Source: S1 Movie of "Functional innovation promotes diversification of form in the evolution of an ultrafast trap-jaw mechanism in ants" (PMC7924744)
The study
The authors compare mandible form and function across many Strumigenys species, using a phylogeny, X-ray microtomography and high-speed video. Some species have simple gripping mandibles; others have a latch-spring (trap-jaw) mechanism.

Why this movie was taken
It illustrates hunting behaviour in one long-mandibled trap-jaw species, Strumigenys elongata. A colony collected in Peru in July 2018 was kept in a small plaster-filled petri dish. Live local springtails, extracted from rainforest leaf litter, were added and roamed freely among the ants. Springtails are the main prey of this genus and have a spring-loaded jumping escape mechanism. Filmed through a stereomicroscope with a smartphone at 30 fps and presented at 30 fps, so in real time; this is not one of the high-speed recordings. Single panel, natural colour, black side bars; no fluorescent markers, experimental treatment, printed clock or scale bar. The brown animal is the ant and the small grey-blue one the springtail.

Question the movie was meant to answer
How do the ant and the springtail behave when they meet, and how does the ant use its mandibles, head and abdomen?

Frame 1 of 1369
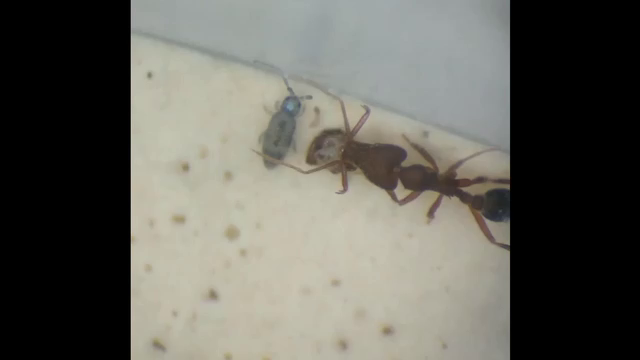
A *Strumigenys elongata* worker stands beside a springtail with her mandibles already cocked, so this is an armed predator at very close range. Both long mandibles stick out sideways from the front of her head, nearly in line with each other and with their hooked tips visible. Her broad, heart-shaped head houses the large mandible-closing muscles. In trap-jaw *Strumigenys*, other work shows that the labrum latches the open jaws while these muscles load a spring. When prey touches the trigger hairs, the latch slips and the jaws snap shut in far less than one 33 ms frame, so this movie can show only before and after.

The springtail's counter-weapon is the furca, a forked lever normally folded beneath its abdomen, which flings it away when released. The contest is therefore between two spring-driven systems, and the movie asks how the ant approaches, strikes, restrains and perhaps stings.

For now the springtail stands with its flank toward the ant and its body intact. One ant antenna reaches across or just above its rear end, probably sensing it by touch or odour, although overlap from above does not prove contact. A dark, rounded object lies between the jaws and the prey; I cannot identify it. No strike has occurred.

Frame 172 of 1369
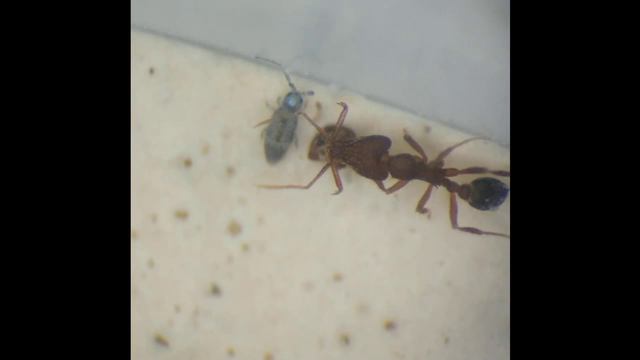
The worker is stalking: she first surveys the springtail with her antennae, then edges closer with the trap still set. For most of these roughly six seconds her body and legs hardly move. Early on, the antenna nearer the dish wall swings across the springtail's head and settles over its front end, while the other stays over its rear, so the two bracket the prey. They are probably gathering touch or odour cues about its position and identity.

Only in the last second does she advance, by a small fraction of her head length. One hind leg shifts forward, her head moves further over the dark object, and the rear antenna swings clear of the prey.

Her mandibles remain wide open, so the latch has evidently not been released. The springtail stays put, without walking or jumping. It may not have registered a threat, or may be freezing; slow movement by the ant probably helps avoid triggering its escape jump.

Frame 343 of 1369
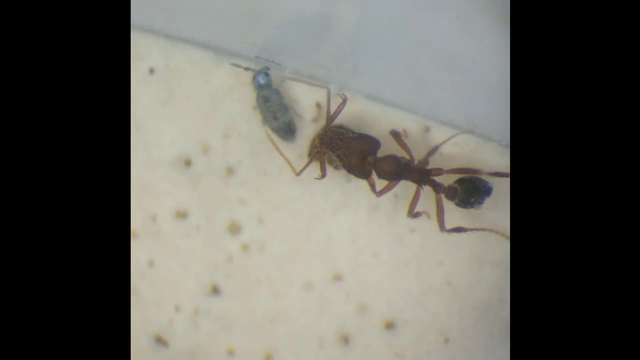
The worker keeps stalking with her trap set, and the springtail makes its first visible response: it walks and turns instead of jumping. For about three seconds the prey stands almost still while she creeps forward. She then draws her antennae in around it, one reaching past its head along the dish wall and the other coming in to its rear.

Within about a second the springtail is moving, blurred by its own motion, and it ends with its head farther along the wall and its rear angled toward her jaws. Antennal contact may have prompted this, but spontaneous walking is also possible. The short displacement argues against furca release, which normally flings a springtail many body lengths.

Her antennae still bracket the prey, probably tracking it. By advancing about a quarter of a head length over the dark object, and with the prey's turn, she has narrowed the gap. Her mandibles remain open and her abdomen is not curled forward, so there is no sign of a strike or sting.

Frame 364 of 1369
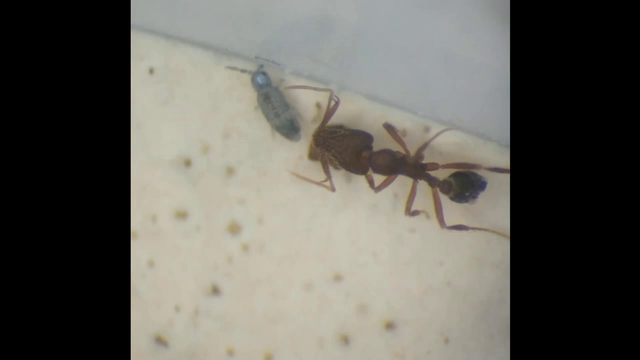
The worker clears one antenna from around the prey and closes in, probably moving from probing toward aligning her jaws, although nothing here shows she has committed to a strike. For about a quarter of a second both animals barely move. Then, within about 0.1 s, her antenna at the springtail's rear flicks back beside her own head, while the wall-side antenna shifts slightly and stays near the prey's front end.

In that same instant the springtail pivots, its head nearly fixed and its rear swinging toward her jaws. The antenna may have nudged it, or its movement may have prompted her withdrawal; the near-simultaneous timing cannot separate these. It stays on the substrate, so the furca has not launched it.

Only afterwards does she creep forward, by about a tenth of a head length. The wall-side mandible is still clearly spread, while the returning antenna partly hides the other. With no snap or grip visible, the latch probably still holds, and her abdomen remains extended behind her.

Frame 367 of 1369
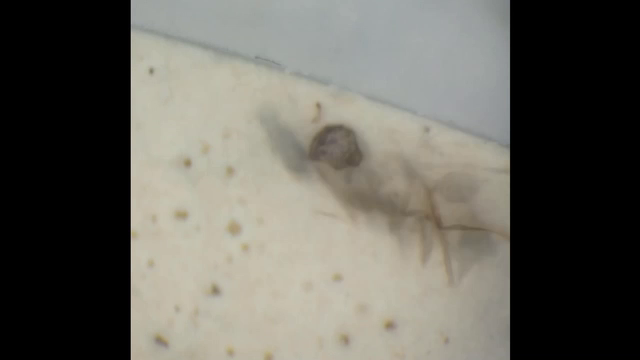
The stalk ends in a sudden burst, and this is the best candidate so far for the strike: within 0.1 s the worker goes from creeping to a violent backward and sideways swing. Her head and body smear away from the wall and her abdomen appears faintly in two places, while at least one hind leg stays sharper, probably as a braced foothold.

The springtail also jerks, shifting away from the wall but staying close to her front end. A tapering smear joins its rear to her head, which would fit long mandibles now closed forward on the prey, but blur hides the jaws themselves. Trap release, with recoil or a deliberate pull backward, is the likeliest cause. A furca kick against her could contribute, and a simple startle retreat is not excluded. The springtail has not been flung clear, which favours a hold.

The dark object stays still and sharp, so it is probably debris that lay beneath her head. No sting is discernible.

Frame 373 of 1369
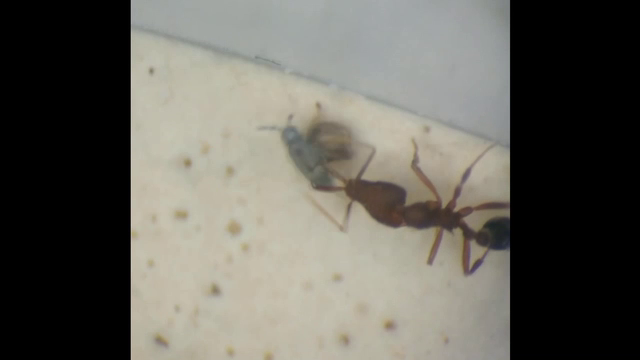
The worker has struck and caught the springtail, which settles the main doubt about the burst. Within 0.07 s of it her body is sharp again and her long mandibles, previously spread sideways, point forward with one on either side of the prey's rear abdomen. They remain slightly apart, probably because the prey's body blocks full closure, so the apical teeth work as a clamp. Latch release is inferred from this before-and-after change; the snap itself is unresolved.

The springtail stays intact and held, antennae spread, while she settles within 0.2 s: her blurred wall-side foreleg comes to rest and both animals shift slightly toward the wall, probably from pulling or struggling. Her elbowed antennae flank the grip. The dark object shifts and blurs, so it is loose, probably moved by a limb or the prey.

A faint pale strip slants from the gripped rear beneath the near mandible and was not visible before the burst. It is probably the furca, already unfolded, so the springtail may have fired its spring during capture without breaking the grip; the stroke itself was not resolved. Her abdomen trails behind, uncurled as far as its visible part shows, so there is no sign of stinging.

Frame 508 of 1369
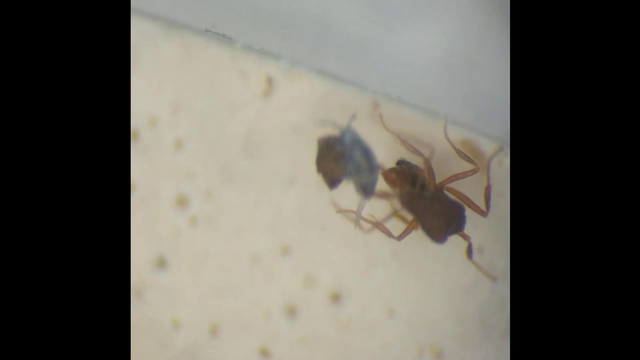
The worker is now bringing her sting to bear: while the mandibles keep their grip, she curls her abdomen forward beneath her body toward the prey. For about 1.5 s she mainly holds on. Over the next three seconds her waist flexes and the gaster folds under the thorax, emerging on the wall side until its tip lies beside the front of her head, close to the springtail's flank. Whether the sting has penetrated is unresolved. In a related trap-jaw ant, workers bend the gaster under the thorax in the same way to sting held prey (PMC3380855).

She also lifts the springtail, which goes out of focus as her thorax becomes foreshortened behind her head. Lifting would deny it purchase for a jump. A pale process with a forked end trails from its rear throughout, most likely the unfolded furca. It was out before the gaster began to curl, so venom cannot explain its release, and any kick has failed to free the animal.

The springtail is active early in the grip: within the first second its thin legs lie across the dark object and the object turns beneath its body. From then on the object travels with the prey against its underside, so the springtail is probably clutching it.

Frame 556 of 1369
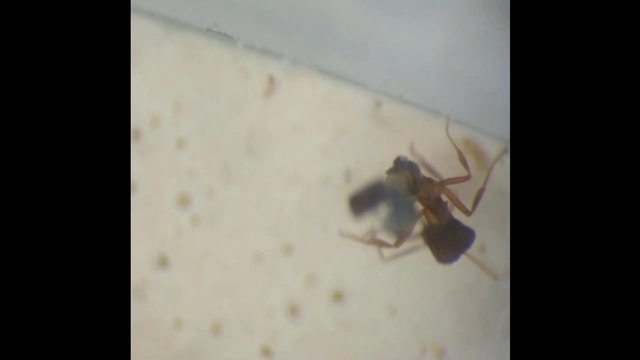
The worker combines two movements to sting: she pushes her gaster, the swollen end of her abdomen, against the prey while lifting the springtail over it with her head and mandibles. For the first half second she mostly holds still, but her gaster tip closes the last narrow gap to the springtail's flank. Over the next second her head tilts up and shifts back, exposing the thorax, and the prey swings across the gaster. The prey now hides the tip and blurs further, as expected if it is rising toward the lens.

Sting entry and venom delivery are therefore likely but unseen. Her banded gaster stays nearly in place while the prey travels, so late in the interval the mandibles do most of the positioning. Several feet remain planted, bracing the lift, although one wall-side leg leaves its foothold.

The springtail, still carrying the dark object, neither breaks free nor thrashes visibly. Aloft, its furca has nothing firm to push against; early paralysis is possible but unproven.

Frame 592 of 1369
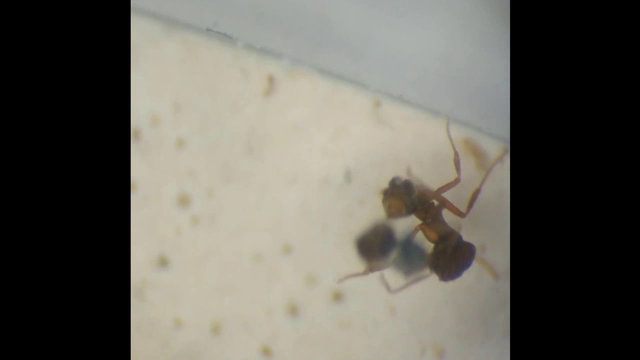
The worker draws the prey off her gaster tip while keeping hold of it, so any sting in place has probably been withdrawn or this bout has paused. Her gaster stays curled, but the springtail, which lay over its tip, slides away toward her jaws over about 0.8 s. The banded gaster surface is uncovered and a clear gap opens beside the prey, then everything nearly holds still for the last 0.4 s.

Two movements add up here. She shifts her whole body away from the wall over planted wall-side feet while a leg on the other side takes a new foothold, and the prey travels about twice as far as she does, so her head must be moving it relative to the gaster. The dark object rotates and travels with it.

The prey neither jumps nor visibly struggles, which fits early venom paralysis but also a firm hold aloft. The sting is unresolved, and because the gaster remains flexed she could be re-aiming for another attempt.

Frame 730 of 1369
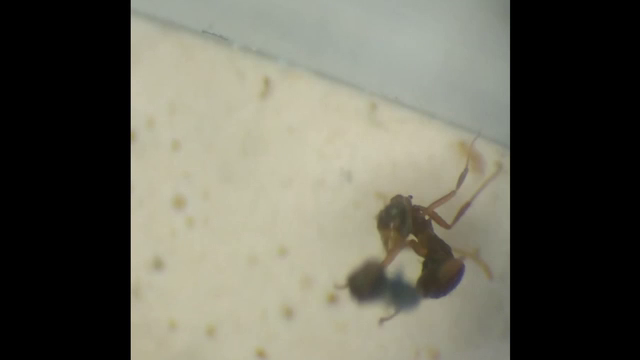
The worker settles into a long restraint phase, holding the springtail aloft in her jaws while her gaster tip is aimed back at it. Over the first second the gaster, flexed forward on the wall side, rolls from a blunt view into a cone whose pale tip points at the gap between prey and dark object. Her head, tipped so that its broad rear lobes dominate, carries the prey about half a head length away from the wall. A blurred, elbowed appendage lying across the head is probably an antenna.

After about three seconds she shifts a wall-side foothold along the dish edge and draws the prey in until it meets the outline of the gaster tip for a few tenths of a second, a plausible moment for a sting. In the last half second she swings it out by half a head length again and the gap reopens. Her head and jaws therefore bring the prey to a nearly stationary gaster, while her other feet brace the load.

The sting remains hidden. The springtail shows no kick or obvious struggle over 4.6 s, which fits venom paralysis, a spent furca or simply a firm grip. The dark object still moves with it, so it is either clutched or stuck.

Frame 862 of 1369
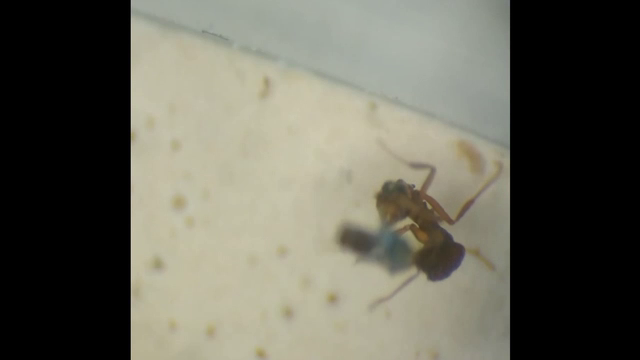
The worker holds the springtail between jaws and gaster tip, works at the dark object with a foreleg, then pulls the prey in, probably to press or re-aim the sting. For most of these 4.4 s her head, thorax and gaster barely shift, and a gap crossed only by her foreleg separates the prey from the gaster tip. In the last 0.7 s a wall-side leg steps back, lifts and swings forward, her head tips, and the prey is drawn back until its outline meets the gaster tip. A sting could enter here, but it stays hidden.

The dark object, meanwhile, pivots against the nearly stationary springtail, first toward the worker's gaster, then outward, then away from it. Her foreleg reaches repeatedly around the object and is briefly raised clear of it, so she is probably pushing or pulling it. The springtail's own legs could also be turning it, which would mean paralysis is incomplete.

The object lies at the far end of the prey, beside the aimed gaster tip, so it may be hindering the sting. No escape kick is visible.

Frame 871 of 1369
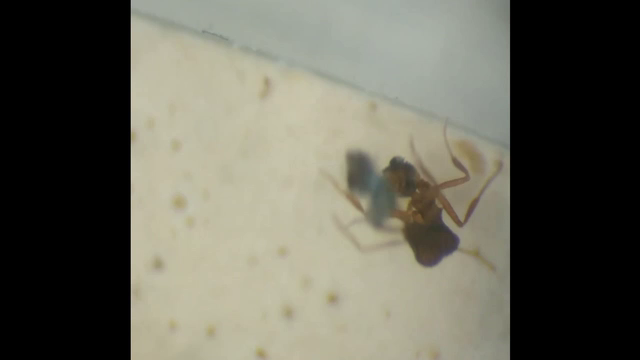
The worker abruptly shifts her whole grip, swinging the springtail toward the dish wall within 0.3 s, probably to re-press or re-aim the sting. She steps with a wall-side leg, swinging it back to a new foothold at the dish edge, while the other wall-side foot stays planted as a brace. Her thorax looks shorter and more upright, and her head, gaster and prey all move toward the wall, with the prey travelling farthest. Body tilt and head movement therefore add together.

The prey slides from the gaster tip to lie along its side, still overlapping it; whether the sting is inside remains hidden. One foreleg now reaches past the prey, possibly steadying or pushing it, and the antennae bend around it, probably monitoring by touch.

The springtail rotates together with the dark object, so this turn is mostly imposed by the ant and says little about paralysis. The smooth, sustained motion argues against a furca kick.

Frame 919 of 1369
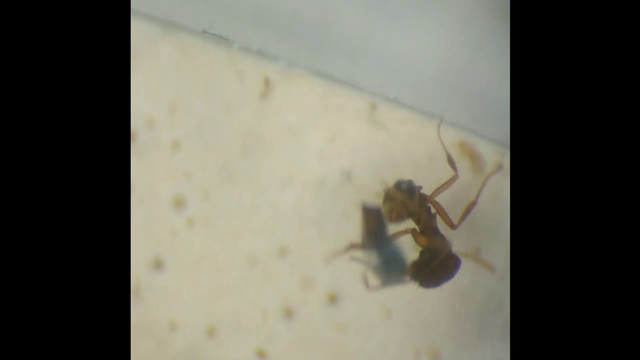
The worker breaks contact between prey and gaster tip, then carries the springtail back, probably to re-aim. Her swing toward the wall continues for about half a second as she lowers and extends her head. The prey comes into sharper focus and separates from the gaster, leaving the pale, pointed tip facing its flank across a clear gap for about one second. Any sting must be out at this point, although the sting itself is not visible.

The exposed grip shows the long mandibles clamped on the prey's rear, with the elbowed antennae reaching around it.

Over the next second she reverses: her head tips up and moves away from the wall, her thorax comes into view, and the raised prey blurs beside her head. One wall-side foot leaves its foothold while two others hold. The gaster stays curled, its tip close to the dark object at the prey's far end, but renewed stinging is not evident.

The springtail moves as a nearly rigid unit, without a visible kick, fitting paralysis or firm restraint. The dark object slips out of view behind the prey and reappears as the body tilts, as expected if it is held against the springtail's underside.

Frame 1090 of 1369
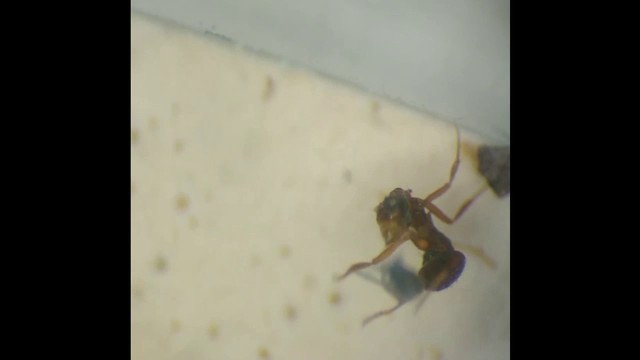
The worker strips the dark object from the springtail with her legs, leaving the prey bare beside her gaster tip. During the first second or so her head tips back and swings the prey about two thirds of a head length away from the wall, while the gaster turns until its cone faces the prey again. Her foreleg keeps working around the object, to which thin pale legs of the springtail still reach.

About 2.4 s in, with the foreleg hooked along its edge, the object flips off the prey and rests between foreleg and gaster for roughly half a second. A wall-side leg then leaves its foothold and folds over the gaster, and within 0.4 s the object passes across the gaster to lie beside a wall-side foot. This sequence shows active removal by the ant, although a weakening hold by the prey could have helped. Stripping it probably clears the springtail's underside for the sting.

For the last 2.4 s she mostly holds the prey beside the gaster tip, drawing it in briefly; contact is plausible but the sting stays hidden. A stout pale process with a forked tip, probably the furca, juts from the prey without kicking, which fits paralysis, a spent furca or a firm grip.

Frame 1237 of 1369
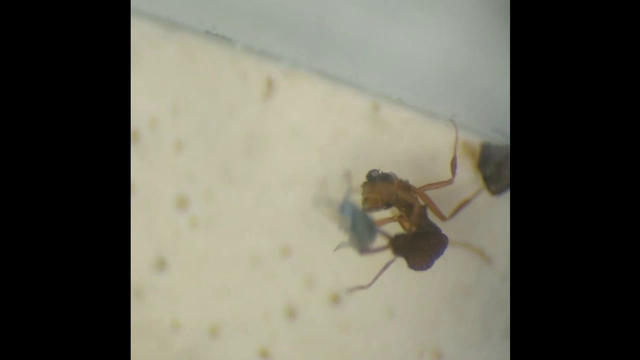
The worker keeps the springtail clamped for about four seconds with her gaster tip aimed at it, then swings it out from under her head, re-exposing the mandible grip. Early in the hold she tips her head and draws the prey up to the gaster tip for about a third of a second, then lowers it, a plausible moment for a sting. A foreleg crossing the prey lifts and resettles its foot, one wall-side leg briefly leaves and regains its foothold, and what is probably an antenna flexes and extends beside her head.

In the last 0.8 s she tips her head down and forward. Its heart-shaped outline comes into view, with two thin processes, most likely the mandibles, reaching to the prey's rear. The springtail swings up against the edge of the gaster tip and then past it, ending with a narrow gap between them, so she may be ending a sting or re-aiming. Two wall-side feet stay planted, bracing the turn.

The forked pale process, probably the furca, keeps its shape through the hold, and the springtail shows no kick even with its body swung clear. This fits paralysis, a spent furca or simply a secure grip.

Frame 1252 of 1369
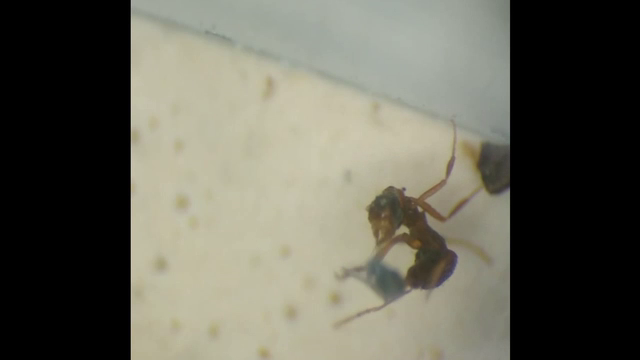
The worker swings the springtail clear of her gaster's flank and brings the gaster's tapered tip to face it, probably re-aiming the sting. For the first 0.1 s she mainly moves her appendages, with one extending past the prey, probably an antenna or foreleg monitoring it. Over the next quarter second her head shifts away from the wall and tips back, foreshortening its outline, while the prey travels about twice as far as her head and turns with it. The motion then slows.

Her gaster also pivots, changing from a foreshortened, blunt view to a cone pointing at the prey's near end. She is therefore positioning both ends of her body against the prey, with two wall-side feet still planted. A blurred, elbowed appendage, probably an antenna, sweeps from across her gaster and thorax to above her head.

A thin link near the gaster tip could be a foreleg or the sting, so penetration remains unresolved. The springtail shows no kick during this turn, and its motion is mostly imposed by the ant, so this adds little evidence for paralysis.

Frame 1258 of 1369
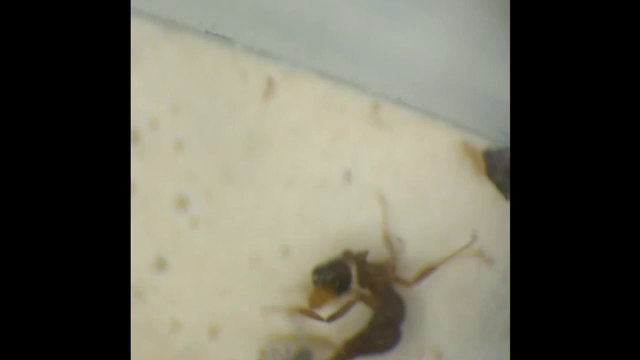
The worker lurches away from the dish wall, losing or lifting her wall-side footholds, and her stable stinging stance breaks up. Within 0.1 s her head extends and the springtail swings well clear of the gaster tip, with two thin processes, most likely the mandibles, still linking head and prey. Her whole body then moves more than a head length away from the wall within another 0.1 s. Both wall-side feet end at new positions, while a paler foot on the far side appears to stay put as a pivot. The dark object jerks as the feet pull away, so it may have been a loose, slipping foothold.

A slip, an active repositioning or a furca kick could explain this; no furca stroke is resolved. Her head now reaches toward a defocused body with pale processes at the edge of view, probably the springtail. Her gaster, shiny and dark with a pale tip, remains flexed but lies far from the prey, so it cannot be stinging at this moment. The mandible grip is cut off from view, so continued capture is likely but not yet shown.

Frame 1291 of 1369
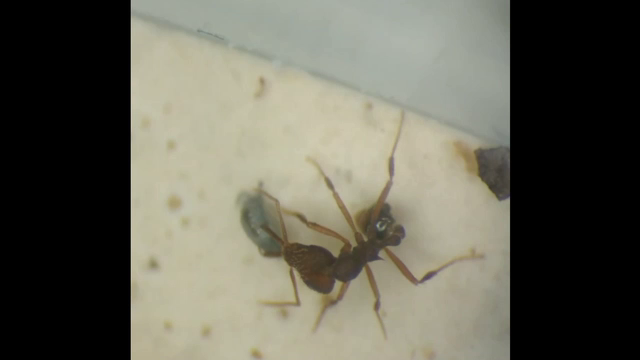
The worker still holds the springtail and is changing from a curled stinging posture to a more extended, well-footed stance, so the lurch was not an escape. Over about the first half second she swings her head and the prey back toward the wall. Her long mandibles come into view, clamped on its rear, with the elbowed antennae reaching along both sides. She then mostly holds, before opening her stance in the last 0.3 s: her thorax and waist emerge, a leg reaches toward the wall and her feet spread widely.

The unbroken grip means that slipping and regaining balance cost her neither the prey nor the jaw hold. A clamp that needs no sting in place probably lets her reset her feet safely.

Her gaster stays flexed but well separated from the prey, so she is not stinging now; she may be finished or regaining her balance. The springtail turns with her jaws and shows no resolved furca kick, consistent with paralysis or firm restraint.

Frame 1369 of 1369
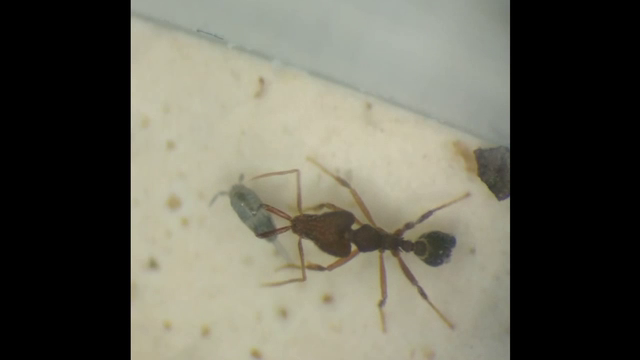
The worker abandons the stinging posture and settles into a stance suited to carrying prey, so this bout of stinging is over, though no carrying is seen before the movie ends. Over about 1.3 s her gaster swings out from its flexed position until her head, thorax, waist and gaster nearly line up. She resets her feet in turn: one foreleg and the wall-side hind leg first, then the other hind leg, while both middle feet stay planted as props.

The mandibles never release the springtail. Their tips span the rear half of its body as her head swings it toward the wall and back. Her antennae extend around it, then fold beside the grip, probably checking the catch by touch.

A pale process trails from the springtail's rear, most likely the unfolded furca, which supports the earlier identification. It makes no visible kick, even with the gaster withdrawn. Venom paralysis is therefore plausible, but sting entry was never seen, and a spent furca or the firm grip could also explain the stillness.

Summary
A *Strumigenys elongata* worker hunts with a latched mandible trap for capture, then uses her head, flexible waist and gaster to bring the prey and sting together. For about 12 s she stalks a springtail with her jaws spread and her antennae bracketing it; late on, the prey turns and walks but does not jump. At about 12.2 s she lurches violently, and by 12.4 s her mandibles clamp its rear. The snap itself is too fast for 30 fps. A pale process, most likely the unfolded furca, is already out from the gripped rear by about 12.4–12.5 s.

She holds on for about 1.5 s, then curls her gaster forward beneath her body by 16.9 s and lifts the prey. The prey overlaps the gaster tip at about 17.3–18.8 s. Until about 42 s she keeps the tip aimed at the prey and repeatedly draws the prey in with her head, most clearly near 23.5, 28.7, 36.8 and 41 s, with gaps between. From about 29.1 to 30.2 s tip and prey are clearly apart. At 33–34 s she strips the dark object off the prey with her legs. After a lurch at 41.9 s she keeps her grip, straightens and ends at 45.6 s with the springtail still held.

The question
The movie answers this partly. It clearly shows a slow antennal approach with open mandibles (frames 1–364), a sudden strike (367), and mandibles that clamp and then retain the prey (373, 877–904, 1237, 1291, 1369). Head and body movements lift and turn the springtail, while the abdomen stays folded forward in a stinging posture (508–1252) and later straightens (1369). The jaws and head bring the prey to the gaster as much as the gaster reaches for the prey. The springtail stays put, walks briefly, and never escapes after capture.

Trap release is inferred from before and after. Sting entry, venom delivery and paralysis are not shown, and neither is a furca stroke. One encounter cannot show how typical this sequence is.

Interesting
1. The springtail tolerates about 12 s of close antennal probing without jumping. Slow approach or chemical camouflage may keep its escape response below threshold. I am sure of the delay, not the cause. Touching springtails with cleaned or scented ant antennae at controlled speeds would separate these.

2. The springtail's legs take hold of the dark object just after capture, and it then lies against the prey's underside, near the aimed gaster tip. At 33–34 s the ant's foreleg and a wall-side leg remove it within about a second. It may shield the prey from the sting, or merely be clutched; weakening legs may have helped its removal. Carriage and active removal are clear, the shielding is a guess. Offering prey with and without objects to grip, and timing paralysis, could test this.

3. A pale process, most likely the furca, is out within about 0.3 s of the strike, before the gaster curls, and still trails from the intact springtail at the end. It probably discharged uselessly during capture; venom relaxation cannot explain its first appearance. My confidence in its identity is moderate, and the stroke was not seen. High-speed side views of capture would show whether it fires before, during or after the jaws close.

